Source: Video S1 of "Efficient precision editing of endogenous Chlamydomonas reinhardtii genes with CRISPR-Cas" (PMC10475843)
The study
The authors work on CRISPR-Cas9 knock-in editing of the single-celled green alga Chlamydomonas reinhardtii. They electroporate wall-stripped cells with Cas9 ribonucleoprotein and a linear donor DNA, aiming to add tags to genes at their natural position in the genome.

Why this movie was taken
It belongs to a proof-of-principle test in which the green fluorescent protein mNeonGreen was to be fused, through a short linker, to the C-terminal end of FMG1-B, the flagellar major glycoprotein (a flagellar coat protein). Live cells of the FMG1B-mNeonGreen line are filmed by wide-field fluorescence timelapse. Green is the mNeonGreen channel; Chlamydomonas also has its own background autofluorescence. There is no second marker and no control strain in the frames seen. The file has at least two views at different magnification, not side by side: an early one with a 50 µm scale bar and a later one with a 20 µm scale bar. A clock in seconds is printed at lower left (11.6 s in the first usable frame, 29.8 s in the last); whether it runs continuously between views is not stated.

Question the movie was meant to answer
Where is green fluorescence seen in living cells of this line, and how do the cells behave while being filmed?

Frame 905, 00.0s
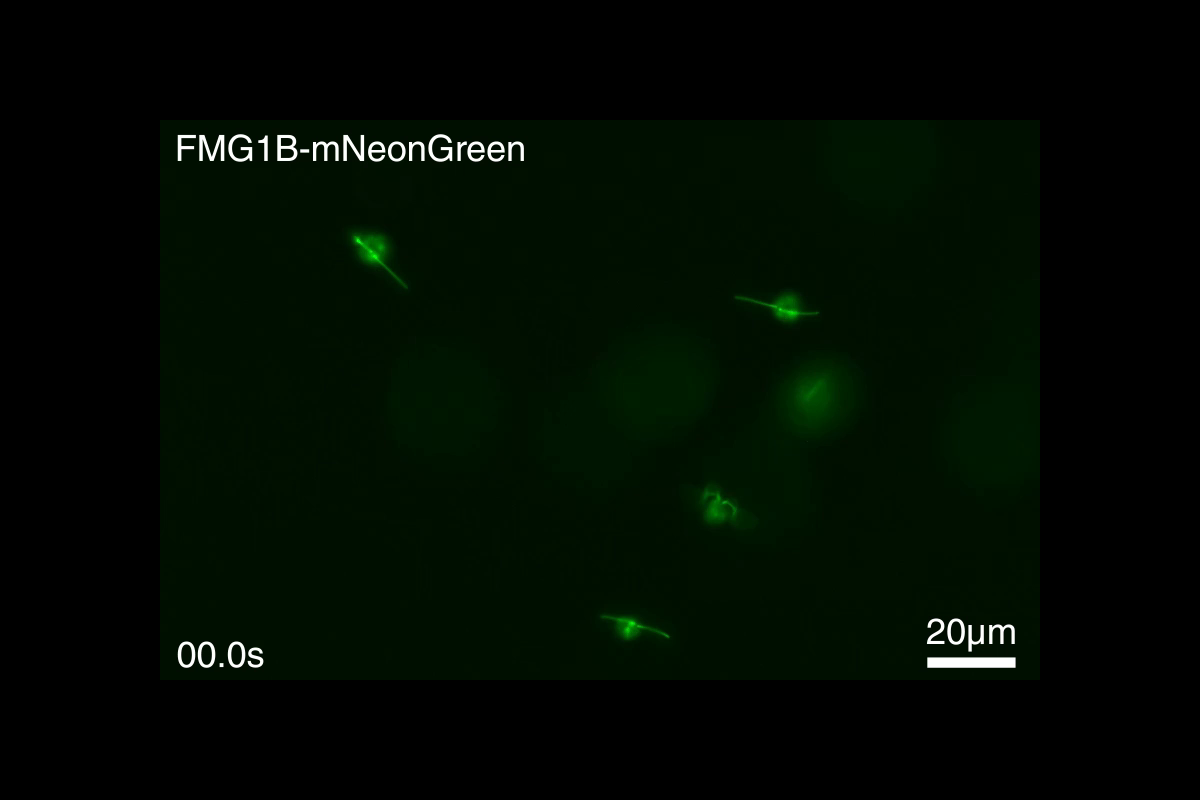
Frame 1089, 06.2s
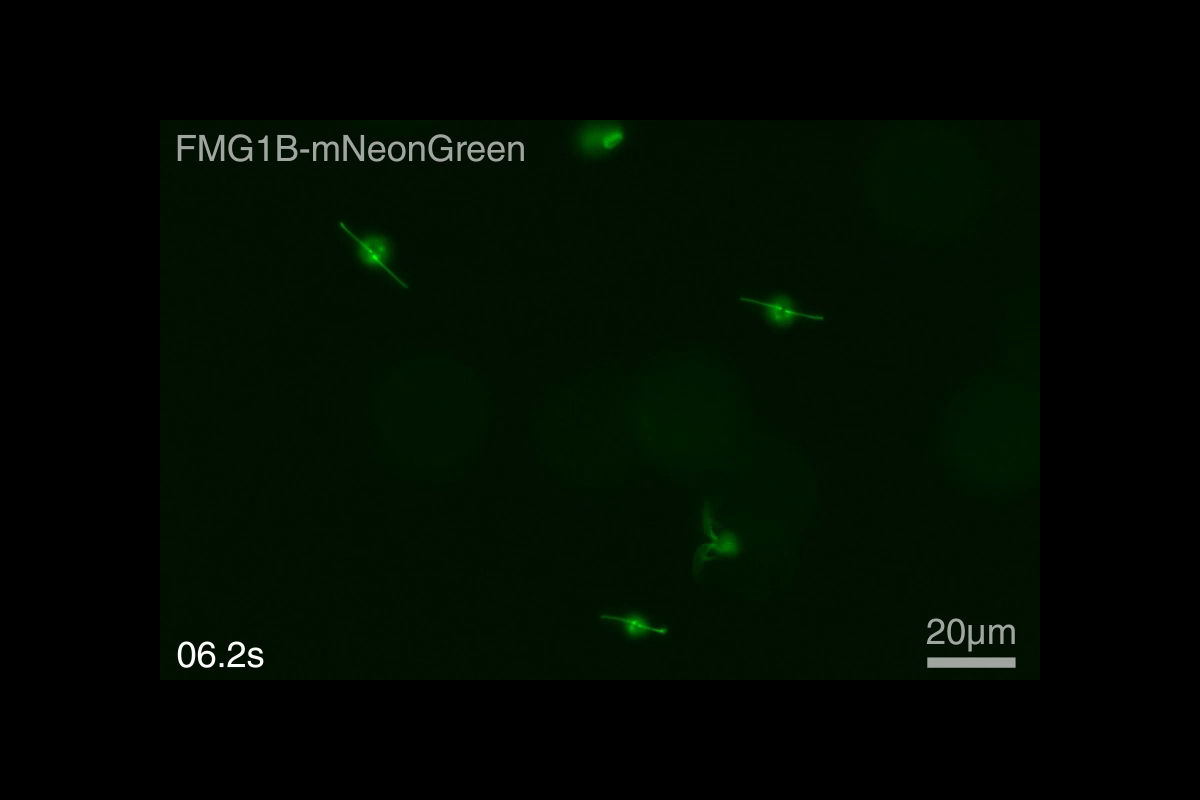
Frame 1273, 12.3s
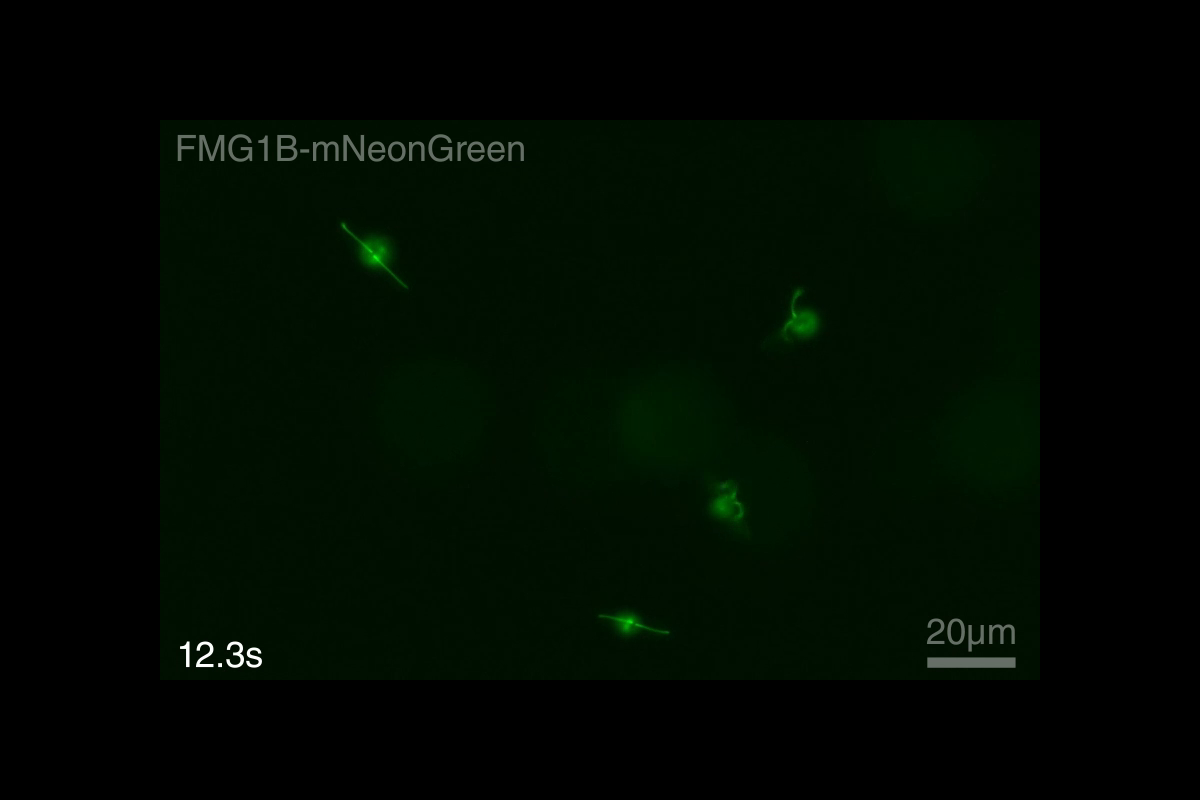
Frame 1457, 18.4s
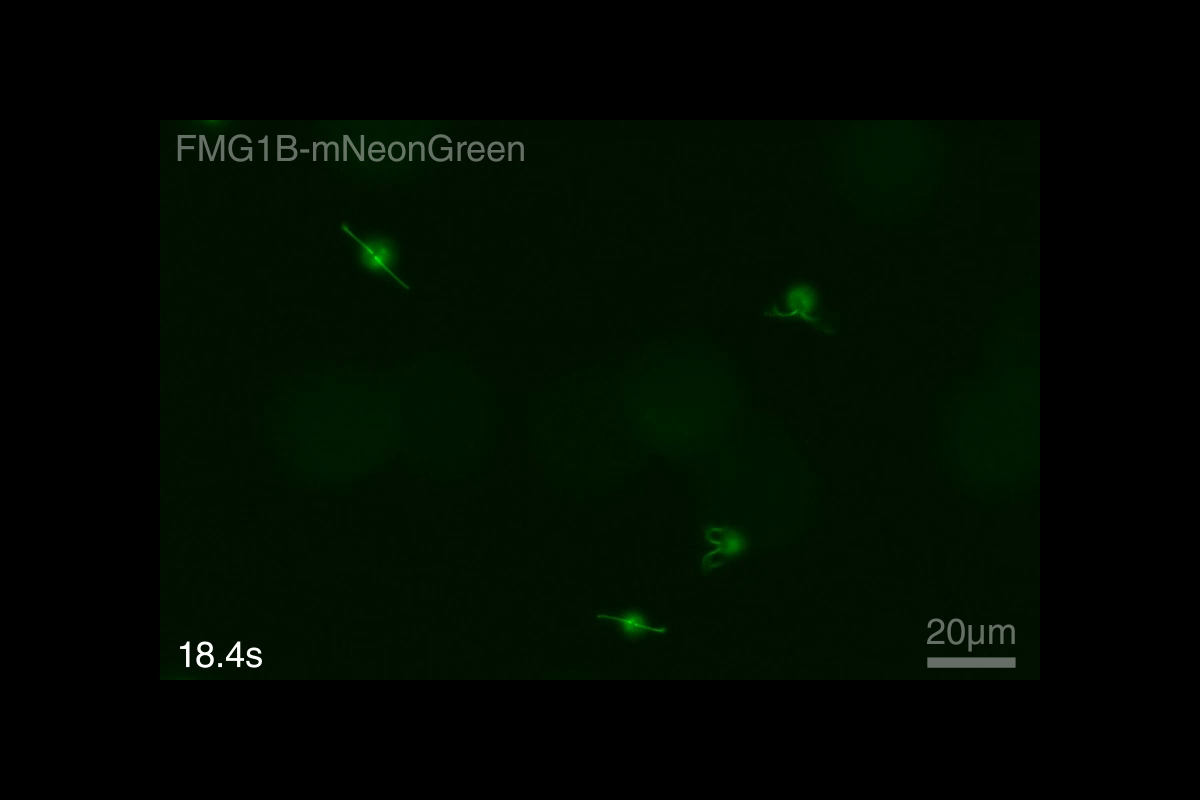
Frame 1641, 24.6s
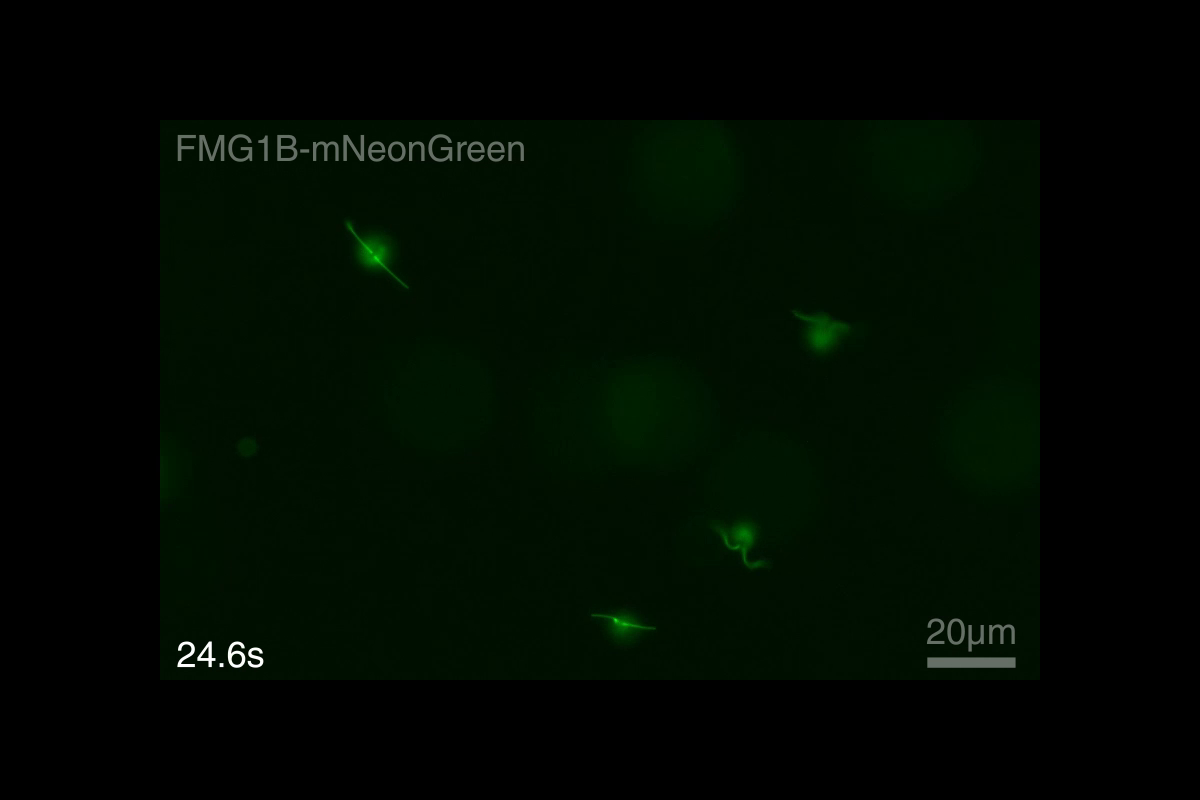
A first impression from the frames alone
The same flagellum repeatedly lifts and reattaches while its partner stays fixed, then stops. Seen: one flagellum folds back into a bright spot and straightens many times, mostly for 0.1-0.5 s early and up to about a second later, while the other stays in place. The folding ends after about 26 s, and then the body shifts about 4 µm. Known: two flagella pulling in opposite directions can stall gliding. Inference: one flagellum has weaker adhesion or intermittent motor activity, so the cell is held mainly by the other; end of the folding may mark re-established grip on both sides or a changed body tilt. Repeated folding of only one flagellum suggests a stable difference between the two, possibly cis versus trans or old versus new. Only one cell shows it clearly.

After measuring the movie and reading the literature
Stuck algae repeatedly lift only one flagellum
In all three algal cells that lie stuck to the glass with both flagella spread, only one flagellum of each cell keeps lifting its outer part and laying it down again while the other stays put, and the cell body usually leans toward the lifting flagellum.

First, what could not be tested: there is no contact imaging, eyespot, IFT marker, untagged strain or second movie. The cause is therefore open; the claim covers three cells in one movie.

Chlamydomonas can hold on to glass with its two flagella stretched in opposite directions. In 3 of 3 such cells in the close view, only one flagellum folds: 19-20, 3 and 11 events. In the upper-left cell the flagellum loses its outer half for a median near 0.3 s and at most 1.5 s, about a third of the time. Its outer light falls from 89 to 34 while a bright spot appears at a hinge about 4.5 µm from the cell centre; the partner's outer light is unchanged. Only the outer half lifts, so this is partial rather than full detachment.

Three details of the first reading need correcting. Long folds come early, not late. Folding ends at 25.1 s and the body then moves 4-5 µm toward the fixed partner. The other two spread cells do it too, before letting go and beating.

The direction of body motion narrows the explanations. If two flagella pull and one lets go, the body should move toward the one still holding, as Shih et al. describe. Here it moves toward the lifting flagellum at 15-16 of 20 and 8-10 of 11 onsets, often already one frame earlier. Exceptions are 2 and 1 events in the opposite direction, and the upper-right cell is undecided at onset (1 of 2). The base of the partner flagellum does not shift consistently (12 of 20, 5 of 11), so this is mostly leaning, not gliding. That lowers my earlier weight on a gliding-motor pull and favours rocking or a beat-like bend, but folds of up to 1.5 s are slow for a beat. The movie cannot decide.

The reader's persistent difference between flagella is supported within cells over 6-25 s. Weaker adhesion is a plausible inference. Cis/trans identity is untested. Renewed two-sided grip as the end of folding is doubtful, since the one cell concerned then moved to one side. Blue excitation itself favours adhesion in this alga.

The source paper does not describe the behaviour in the text searched, Figs 1 and 2 or the supplement. Figs 3 and 4 were judged from their legends. The nearest known result is one-flagellum lifting during gliding reversals in PMC3679542. What remains new is repeated half-lifting of the same flagellum with the body leaning toward it. I score it as a modest new case of a known behaviour.

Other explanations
1. Focus or exposure artefact, 3%: partner light 69.2/69.2, redistribution along one flagellum only.
2. Simple tug-of-war release for the short events, 15%: predicts motion toward the partner; seen in 2/20 and 1/11 onsets, 1/2 in the upper-right cell. May explain the final 4-5 µm shift of the upper-left cell.
3. Axonemal bend (suppressed beat) of one flagellum, rocking the body, about 50% as the driver: the upper-right and lower cells beat after release and there is little base translation. Against: folds last up to 1.5 s at irregular intervals (CV about 0.6).
4. Gliding-motor (IFT) pull toward the lifting flagellum, about 25%: body motion often precedes the lift. Against: no consistent base shift (12/20, 5/11); lead is only 1-2 samples.
5. Pushes from passing swimmers, 5%: haze at onsets not above chance in 3 of 3 cells; one upper-right fold does coincide with a passing cell.
6. Cis/trans or old/new difference: untestable, no eyespot.
7. Effect of the tag or the excitation light: cannot be excluded, no control strain.

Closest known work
PMC3679542 (Shih et al. 2013, opened at passages), the nearest: in 60% of 40 gliding reversals the cell lifted one flagellum and moved toward the attached one. Same: one flagellum lifts from glass. What is left as new: the same flagellum lifts only its outer part up to 20 times in a held cell, with the body leaning toward it in most events. Many of their experiments used paralysed pf18 cells.
PMC12021028 (2025, opened at passages): FMG1 regulates rather than confers adhesion; blue light favours adhesion; uses the CC-6012 line as background. No one-sided folding in passages read.
PMC7759384 (2020, opened at passages): spread gliding posture and adhesion forces. No flagellum-by-flagellum lifting in passages read.
PMC7595284 (not opened; abstract opening only): a tagged protein prefers the trans-flagellum; a lead only.

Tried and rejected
Rejected: duplicated frames; global defocus; swimmers as trigger.
My first threshold split long folds and gave 12 events; re-scored to 19-20.
MEASUREMENTS AGAINST MY READING: body motion away from the fold at 2/20, 1/11 and 1/2 onsets; no consistent partner-base shift (12/20 toward, 6 away; 5/11 toward, 5 away); upper-right onsets do not show the direction (1/2; 1/3 at another threshold), though 2/2 or 3/3 do one frame earlier. Partner-side body edge: lower cell one side r 0.87, other side 0.09; upper-right above the null on one side only. Upper-left straightening gave 8 of 12 returns in the isolated set. The partner-base measure may itself be disturbed by overlying body light. Lower-cell folds are shallow: only 1 crossed the deep-fold threshold.
The low-magnification view was looked at in eight frames and not scored; flagella not resolved well enough.

